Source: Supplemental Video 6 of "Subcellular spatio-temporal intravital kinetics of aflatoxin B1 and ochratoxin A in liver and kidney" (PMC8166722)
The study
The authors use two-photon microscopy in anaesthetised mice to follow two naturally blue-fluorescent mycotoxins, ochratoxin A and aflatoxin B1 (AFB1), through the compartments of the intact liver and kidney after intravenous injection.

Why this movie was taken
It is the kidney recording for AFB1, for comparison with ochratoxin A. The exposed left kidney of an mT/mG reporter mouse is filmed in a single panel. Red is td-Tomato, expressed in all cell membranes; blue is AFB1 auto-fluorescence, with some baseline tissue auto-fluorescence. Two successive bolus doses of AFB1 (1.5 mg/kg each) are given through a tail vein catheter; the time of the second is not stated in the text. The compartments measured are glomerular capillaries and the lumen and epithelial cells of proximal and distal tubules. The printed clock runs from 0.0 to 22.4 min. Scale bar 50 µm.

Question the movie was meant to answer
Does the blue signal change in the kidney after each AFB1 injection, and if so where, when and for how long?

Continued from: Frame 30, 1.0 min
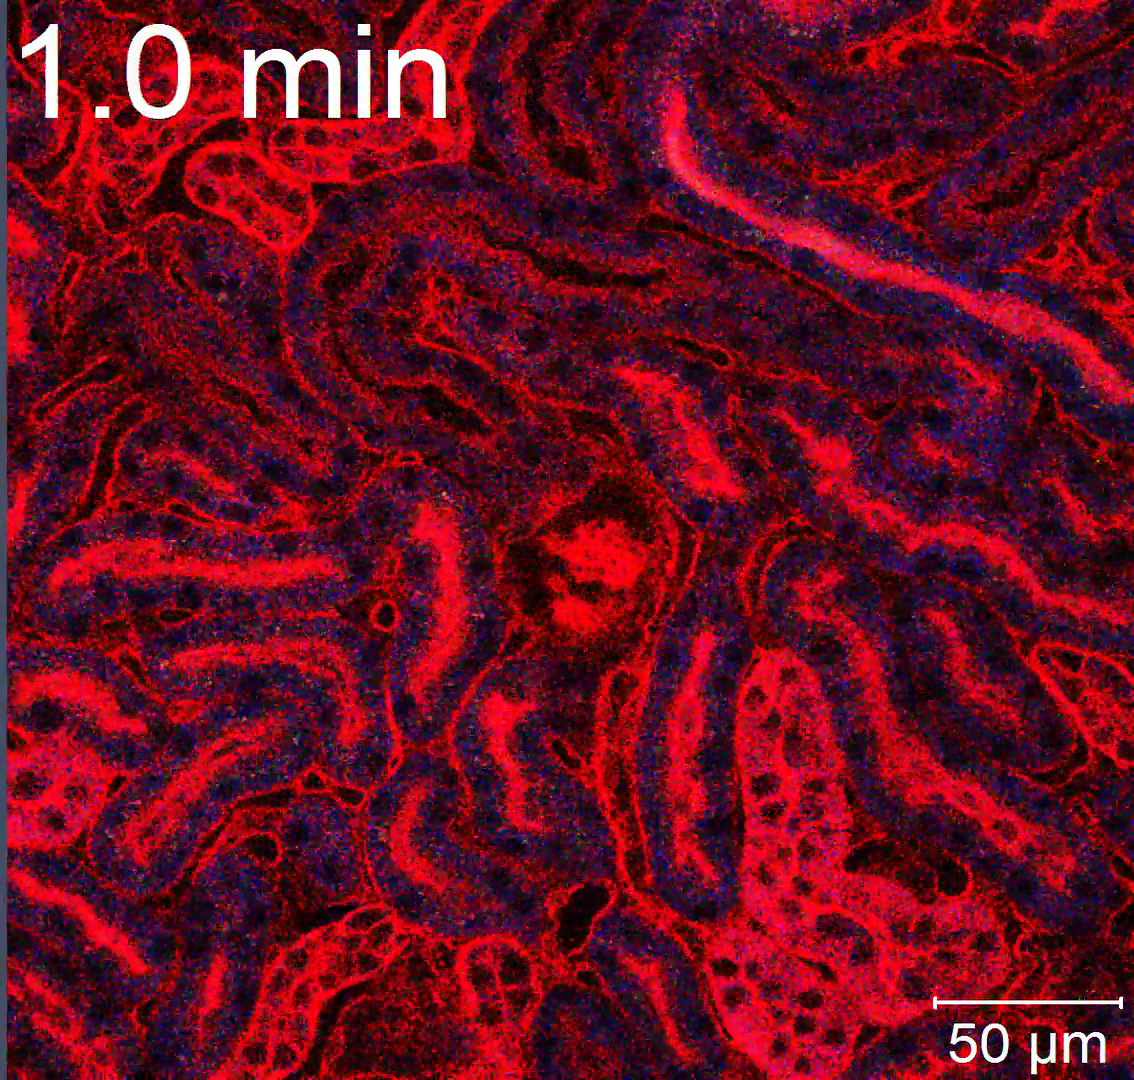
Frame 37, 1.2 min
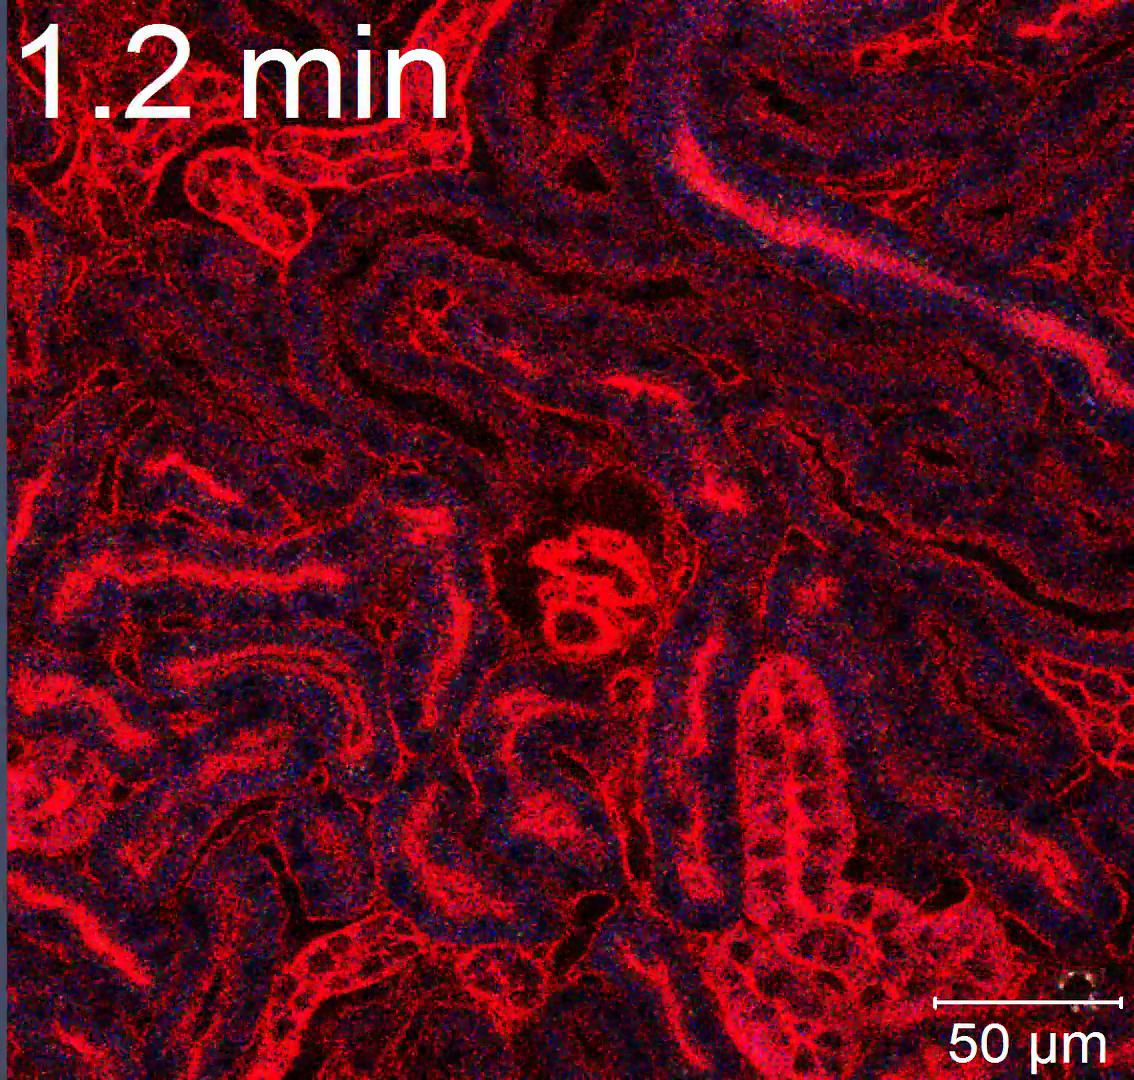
Proximal tubules are refilling with luminal fluid, so filtration is probably recovering, although it is not measured directly. The short slits in the curved tubule above the glomerulus lengthen into a nearly continuous dark lumen. The long tubule to the right of the glomerulus, its brush borders still pressed together at 1.1 min, then opens a narrow channel along much of its length.

Depth alone explains this poorly. The tuft leaves the plane, exposing only Bowman's space, then returns as clear loops, yet the curved tubule's lumen stays open throughout. The second tubule opens while the tuft section changes little, which strengthens the 1.0 min reading of real reopening. Many tubules left of and below the glomerulus remain closed. Filtrate may be reaching early segments or better-perfused nephrons first, but flow direction is not visible.

The proximal cells are losing the blue fluorescence they gained: by 1.2 min the curved early tubule and the tubules left of the glomerulus are within about 15% of their starting level, and the distal or collecting cells have fallen back too. Clearance of AFB1 into returning blood or filtrate would explain this, and so would NAD(P)H being oxidised again as perfusion improves. The closed tubule at upper right clears more slowly, both in its cells and over its brush border. Capillary interiors and the new lumens remain dark.

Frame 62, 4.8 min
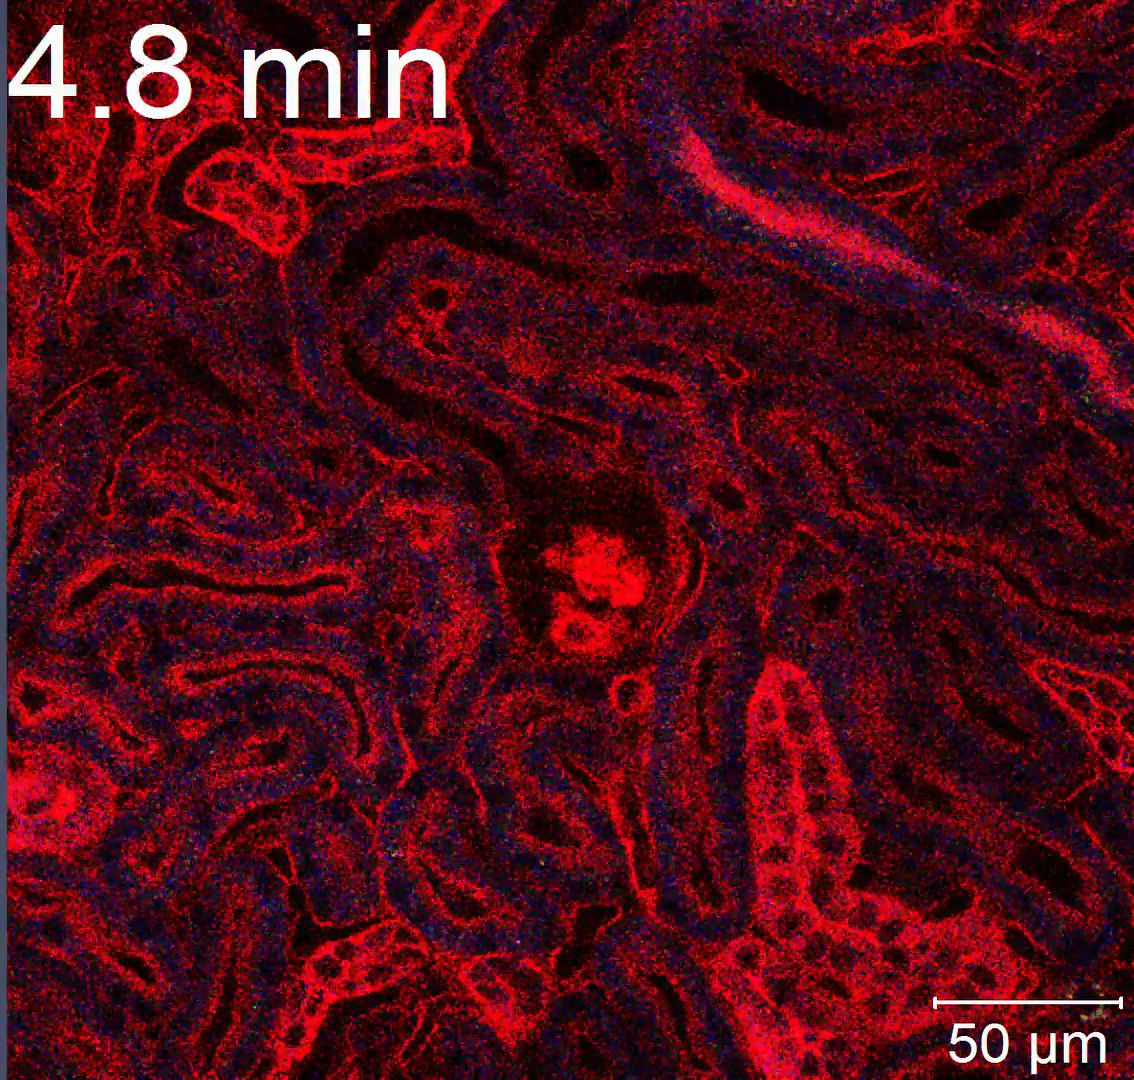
Filtrate has now refilled most proximal tubules, so the nephrons have probably recovered filtration after the brief interruption. Tubules left of and below the glomerulus, still closed at 1.3 min, open by about 2.0 min as their joined td-Tomato brush borders part into two linings around a dark lumen. Widening continues more slowly until about 2.7 min, then the pattern largely holds. It survives small depth changes in the tuft, so focus cannot explain it.

The curved tubule, among the first to reopen, now appears to join Bowman's space. It is therefore probably this glomerulus's own early proximal segment, which would explain why it filled ahead of others. The long tubule at upper right stays closed, but it was already closed at the start, so it is not a failed recovery.

Blue-channel signal in the epithelium returns to its starting level by about 2.0 min and stays there. The proximal gain thus lasted under two minutes from onset to full recovery. If it was AFB1, these cells took it up within seconds and did not retain a visible store. The signal's return alongside the reopening lumens also fits NAD(P)H recovering, so the two remain hard to separate. Capillaries, Bowman's space and reopened lumens stay dark.

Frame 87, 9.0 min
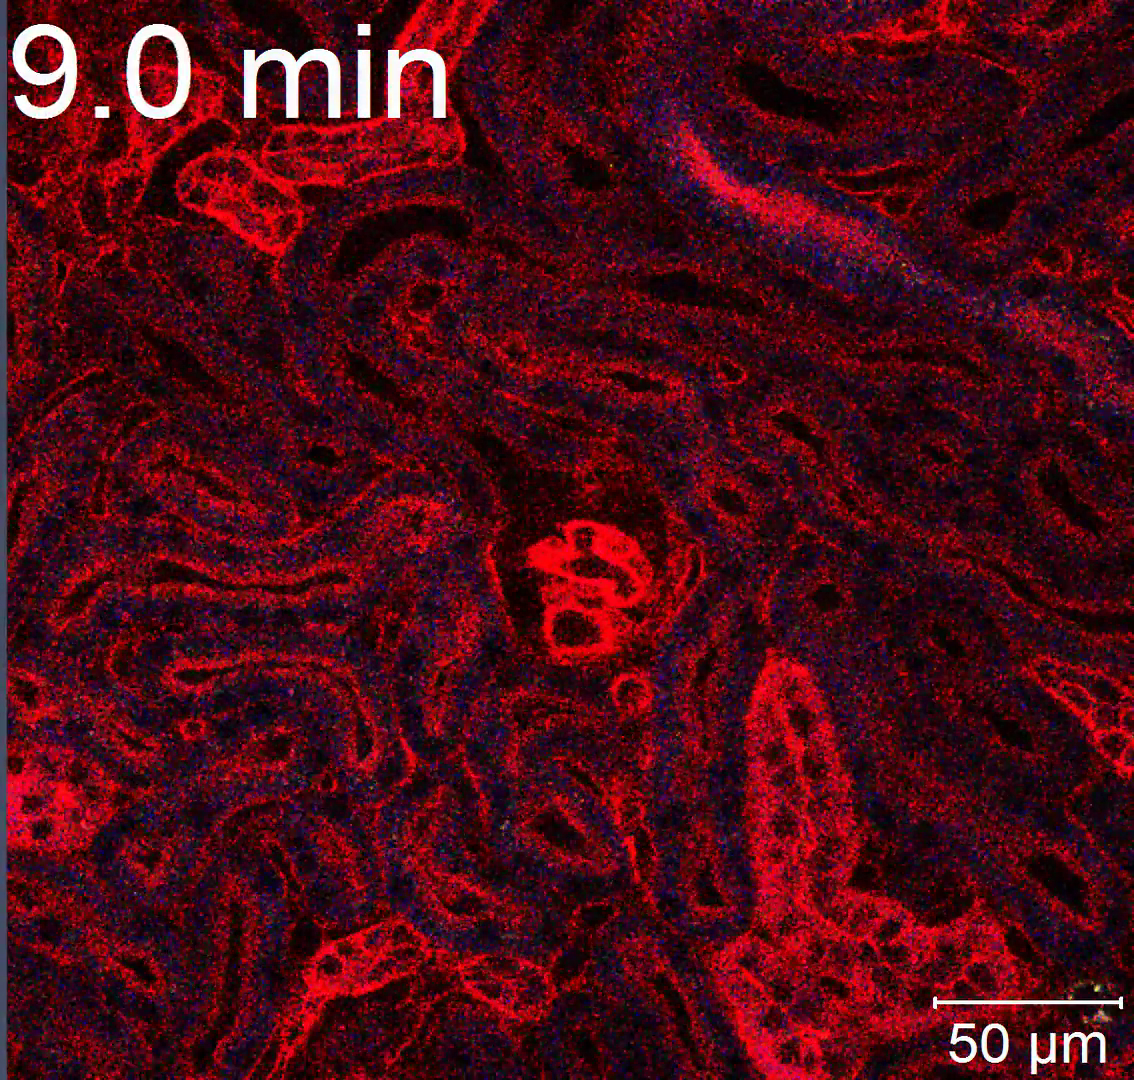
The kidney is holding a steady state: nephrons keep open, fluid-filled proximal lumens for about four minutes, so filtration and reabsorption are probably back in balance after the early interruption. Lumens left of the glomerulus and at the far right stay open throughout.

The curved early proximal tubule keeps its link to Bowman's space until about 7.7 min, then appears as separate dark pockets. This is probably a slow depth drift and not a second closure: its remaining pockets stay wide, other tubules stay open, and the tuft now shows larger loops with clear, dark interiors. The long tubule at upper right also fades along its far half, as if leaving the plane. Its nearer half remains closed, as it has been since the start.

Proximal epithelium keeps only its weak autofluorescence, with no second rise and no slow accumulation. The gain of the first two minutes therefore left no visible residue in the cells. Capillaries, Bowman's space and lumens stay dark, so no circulating or filtered AFB1 is detectable at this stage.

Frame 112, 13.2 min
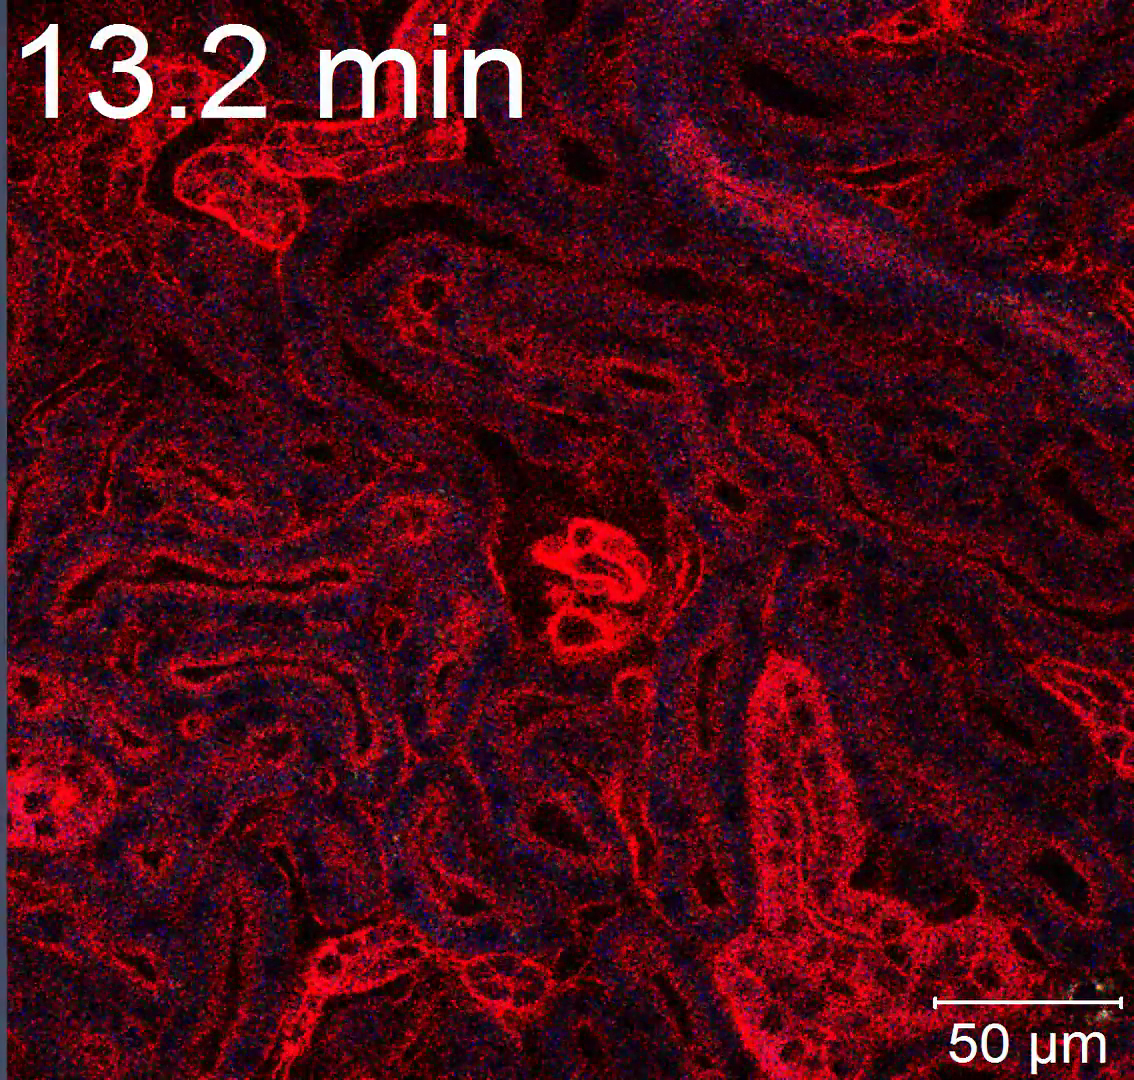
The nephrons remain in steady state, and this glomerulus still has a fluid-filled early proximal tubule leading away from it. The tubule's separate pockets persist until about 10.3 min, then by 11.0 min merge into one dark, curved lumen that leads back to Bowman's space and stays continuous to 13.2 min. The tuft changes at the same step, from large, broad loops to a smaller group, while other open lumens keep their width. A depth shift explains this better than a burst of filtration, and it supports the 9.0 min view that the tubule had not closed again.

The far half of the long proximal tubule at upper right also returns to view, its centre still filled with td-Tomato brush border, so that stretch remains closed even at the recovered depth.

Proximal epithelium keeps its weak blue-channel autofluorescence, with no sustained rise, and capillaries, Bowman's space and open lumens stay dark. With a filtrate path visibly open, closed lumens are unlikely to be hiding AFB1; it is absent or below detection.

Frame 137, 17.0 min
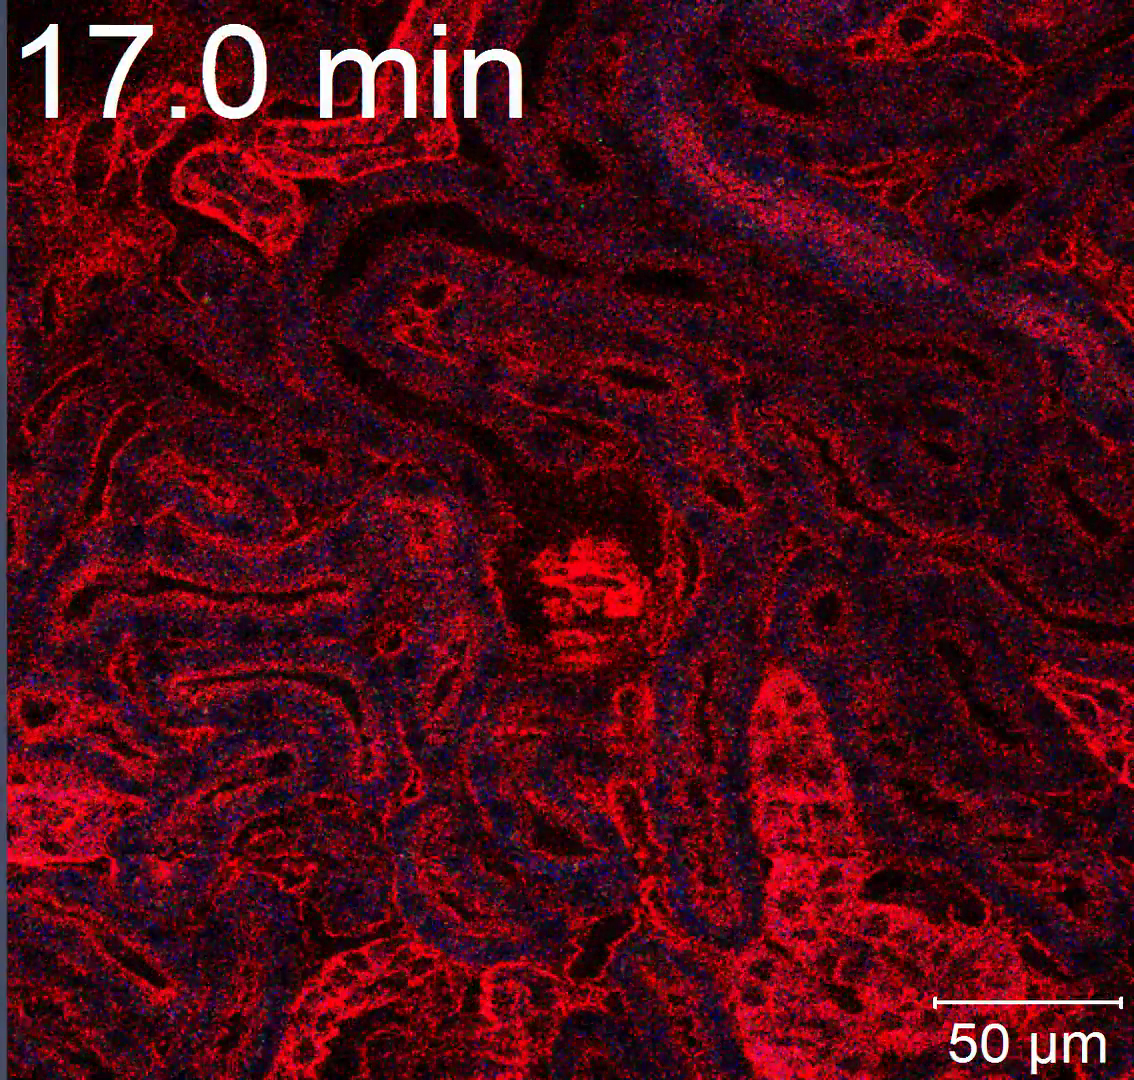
The nephrons hold their steady state to about 16.7 min, and then the kidney is jolted again. Until then proximal lumens stay open, and the early proximal tubule keeps its fluid-filled path from Bowman's space. The vessel below the glomerulus looks narrow or wide as the tuft's section changes, so this is probably depth drift and not vasodilation.

At 17.0 min the glomerular loops and the td-Tomato-rich distal or collecting cells are cut into horizontal bands, as the tuft was at 0.2 min, so the tissue moved during the scan. Just before this, the recording changes from one frame every 10 s back to one every 2 s, the rate used around the first jolt. The experimenters were therefore probably expecting something, and the second AFB1 bolus is the obvious candidate. The earlier jolt was followed by closure of the proximal lumens and a gain of blue fluorescence in their cells, so a repeat of both would strengthen the link. The early proximal tubule is still wide; some lumens to the left and below look thinner, but motion could explain that.

Proximal epithelium is at its baseline blue-channel level, and Bowman's space and open lumens stay dark, so no new AFB1 has yet arrived.

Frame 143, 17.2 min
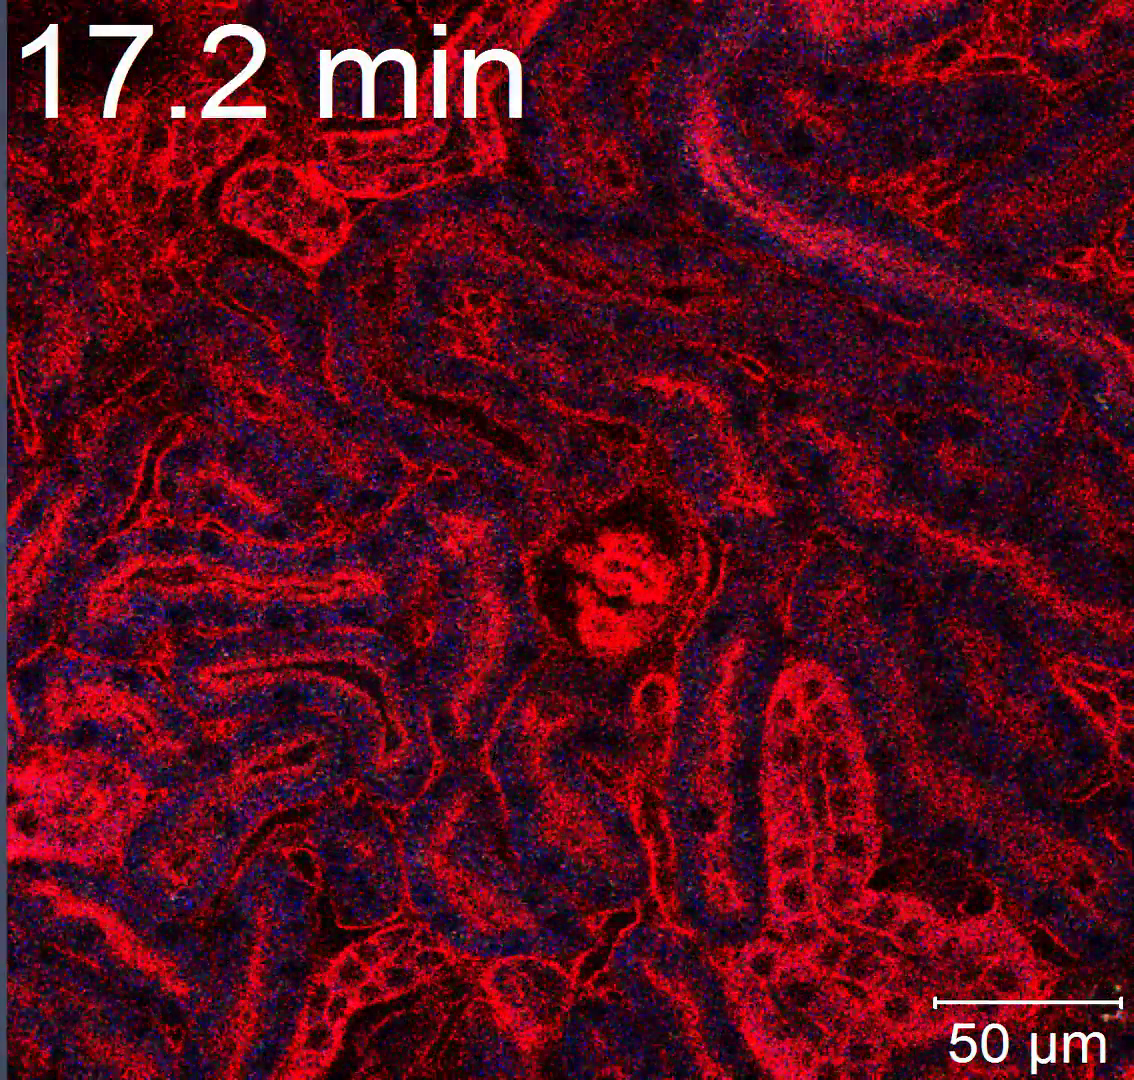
The proximal tubules are losing luminal fluid again, so filtration has probably dropped for a second time. Their lumens stay open through the jolt, when the glomerulus briefly shrinks to a sliver as the organ shifts depth. They then narrow within seconds as the tuft returns, until td-Tomato brush borders meet in most tubules. The early proximal tubule keeps only a short slit near Bowman's space. The tuft's loops are visible again and Bowman's space stays open, so the glomerulus has not collapsed; ongoing reabsorption could empty the tubules once inflow falls.

As the lumens close, the proximal cells gain blue fluorescence a second time. By 17.2 min the curved early tubule and the tubules left of the glomerulus are roughly 50% above their level before the jolt, with a much smaller td-Tomato change in the left-hand group. The signal again lies in the cell bodies while brush borders gain less, so AFB1 is probably entering from the blood side, although NAD(P)H rising in poorly perfused mitochondria would have the same place and timing.

The repeat makes chance or depth alone unlikely. Two jolts, each followed by closure and an epithelial gain, match the two planned boluses, so these are probably the injections, with the toxin, vehicle, volume or handling lowering blood pressure or constricting renal vessels.

